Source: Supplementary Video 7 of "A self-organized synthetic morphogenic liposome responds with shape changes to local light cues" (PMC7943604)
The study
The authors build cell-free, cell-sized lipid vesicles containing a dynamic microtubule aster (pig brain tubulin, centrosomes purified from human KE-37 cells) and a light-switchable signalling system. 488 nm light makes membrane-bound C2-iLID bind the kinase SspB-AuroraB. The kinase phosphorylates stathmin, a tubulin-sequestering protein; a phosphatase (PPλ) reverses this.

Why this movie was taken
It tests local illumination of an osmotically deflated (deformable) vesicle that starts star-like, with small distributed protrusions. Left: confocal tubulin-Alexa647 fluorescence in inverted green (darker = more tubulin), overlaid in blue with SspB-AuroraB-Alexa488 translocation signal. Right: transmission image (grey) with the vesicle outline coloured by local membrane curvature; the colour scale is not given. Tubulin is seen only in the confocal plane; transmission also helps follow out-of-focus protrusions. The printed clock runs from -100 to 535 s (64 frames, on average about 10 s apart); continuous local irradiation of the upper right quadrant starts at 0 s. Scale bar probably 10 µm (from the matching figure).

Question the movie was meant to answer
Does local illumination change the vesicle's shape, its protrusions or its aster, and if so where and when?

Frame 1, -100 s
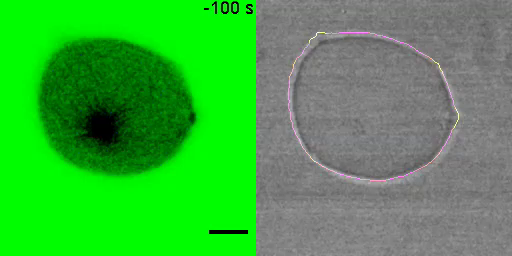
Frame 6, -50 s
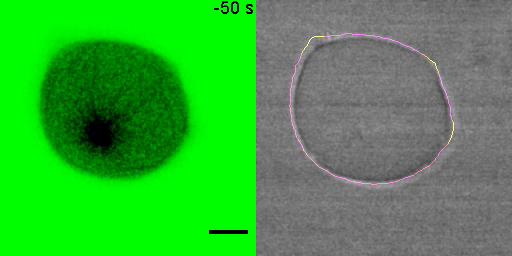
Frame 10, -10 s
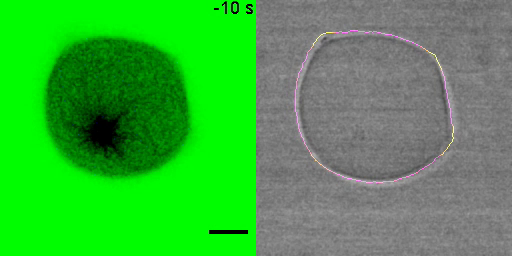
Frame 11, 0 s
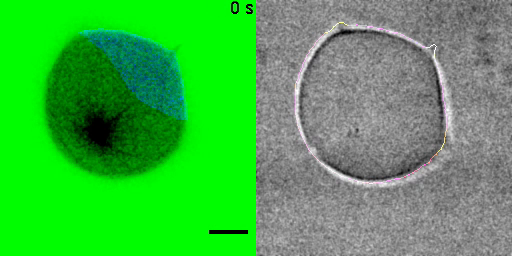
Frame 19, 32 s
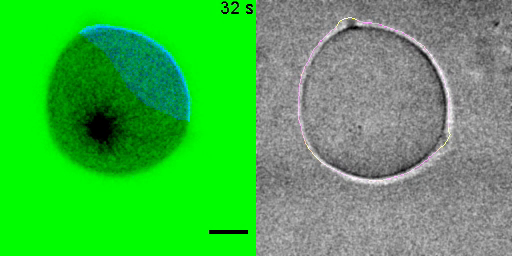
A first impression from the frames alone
Abrupt sharpening and then rounding of the lit wall as the light comes on. Seen: the existing lit-side corner is drawn into a spike at 0 s and is gone by 4 s, and the nearly straight wall beside it becomes a smooth arc by 8 s. This is among the fastest shape changes in the movie and runs opposite to the expected growth. Known: buckling, catastrophe or tip slippage removes push quickly, whereas kinase-driven tubulin release should need longer. Inference: coincidence is possible, since corners are lost in the dark too. A direct effect of blue light (microtubule breakage, or a photochemical change in membrane tension or area) or a step in imaging conditions would also fit, and would reset the shape before signalling begins. The transmission contrast changes at 0 s, but the spike is still present then, so the changed contrast alone does not explain the loss.

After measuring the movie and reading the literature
A microtubule spike vanishes as light comes on
In one cell-like vesicle, a thin microtubule-filled membrane spike seen in the first blue-light frame vanishes within 4 seconds and the wall beside it rounds up; it happened once in six vesicles, and a chance release of a microtubule push fits better than a response to light, though the cause was not tested.

The deciding test is missing: no light-only or kinase-free star-like vesicle aligned to onset is available, so the cause is untested. What is seen is one event in one of six vesicles.

In the first illuminated frame the corner inside the lit sector carries a thin spike, visible as tubulin outside the wall and as a kink in the transmission outline. Tubulin outside the wall is 7 units at -10 s, 29 at 0 s and 6 at 4 s. The spike is about 4 µm long, and the walls beside it bow out as it goes. This is the largest lit-side change of 63 intervals; without the spike bins it ranks third or fourth, behind the step from -10 to 0 s.

The build-up began in the dark. The right wall flattened from -30 s (bow 6.9, 4.8, 4.0, then 3.1 px at 0 s) and returned to about 6 px. This resembles one push-and-release cycle: a microtubule tip tents the membrane, and the walls relax when it lets go. How it lets go is not shown.

Similar losses occur without a light change: 2 in 9 dark intervals in Video 8 by transmission, a tip in kinase-free Video 1 and a tether on the unlit side here. A published motor-driven system also shows microtubule tubes that are transient and retract.

Several results go the other way. The corner had lasted through all 100 s of darkness and did not re-form at that angle for about 200 s. An automated tubulin count found only 1 loss in 54 dark intervals and none in this vesicle, though it misses known cases. The absence of repeats is weak evidence: 0 of 5 other vesicles, but only Video 4 clearly had a small lit protrusion at onset, and that one persisted. One stathmin-free vesicle does rank first at onset, by a trivial amount.

Two cautions on timing. Between -10 and 0 s contrast doubles, the vesicle jumps 3 px and other corners shift, so a pause or refocus may lie there. And kinase recruitment is about half complete at 4 s, so the event is not strictly before signalling, although its sign is opposite to growth.

Fig. 9d already plots the -40° track ending at onset; the text discusses transient protrusions generally, and Supp. Figs 8 and 10 show no matching event. I read it as an ordinary protrusion loss coinciding with light onset, at about 70%; a direct light effect stays open for this vesicle.

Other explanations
Direct blue-light effect (microtubule breakage, or membrane tension/area change), about 13%. For: timing, lit sector, lit wall changes more than unlit, corner stable in the dark beforehand. Against: 0 of 5 other vesicles repeat it; the neighbouring corner at the edge of the lit sector persists; spike pushing and flattening preceded the light; a protrusion present at onset persists in Video 4 under global light; equivalent radius barely changes (72.9 to 72.4 px). In Supp. Fig. 10 a protrusion beside the locally lit area is still present in the frames after onset, but it has no dark frames for comparison. No light-only control.

Imaging step, hidden pause or focus change, about 15% as sole cause. For: contrast step, 3.1 px shift and jumps of other corners between -10 and 0 s; whole-outline change is also large then (3.34%); Videos 4 and 8 also slightly exceed their dark maxima at -10 to 0 s (2.64 vs 2.60; 3.32 vs 3.21), while Video 5 (both vesicles) and Video 6 do not. Against: spike present after the switch, and no similar contrast step between frames 11 and 12. A spike leaving the focal plane is not excluded, though transmission loses it too.

Kinase signalling, about 2%. Membrane blue is 90 at 0 s, 131 at 4 s, plateau about 164, lumen flat, so recruitment is about half done at 4 s and the event is not strictly before signalling starts; but tubulin release would favour growth, the opposite sign.

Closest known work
PMC7943604 (source, opened): same event plotted in Fig. 9d; transient MT spikes and their exchange described; loss at light onset not discussed.

PMC12084157 (opened): microtubule bundles in vesicles poke the membrane into tube-like protrusions that are 'transient and retract', and buckle against it. Same: push-and-release protrusions. Differs: kinesin-driven bundles, no centrosome, no optogenetic signalling. Only the coincidence with light onset, n=1, is left as new.

Search hits not opened: PMC12078856 (microtubules in hybrid vesicles), PMC4611486 (light damage and microtubule growth speed in cells), PMC9780837 and PMC8323123 (vesicle changes by added photoswitch or photosensitiser).

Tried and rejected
A first segmentation failed as display brightness changed and an adaptive one failed near the aster; replaced by a radial edge at fixed threshold. Contour-drawing error rejected because tubulin shows both spike and rounding. My earlier wording that such cycles are 'common' without a light switch was narrowed after counting: 1 of 54 dark intervals by tubulin, 2 of 9 by transmission in Video 8. The spike-loss detector misses known cases, so its absence counts are weak. Intervals of 4, 10 and 15 s are compared directly; this makes the 0-4 s change more outstanding. Searches on microtubule photodamage and blue-light vesicle tension found no matching result.

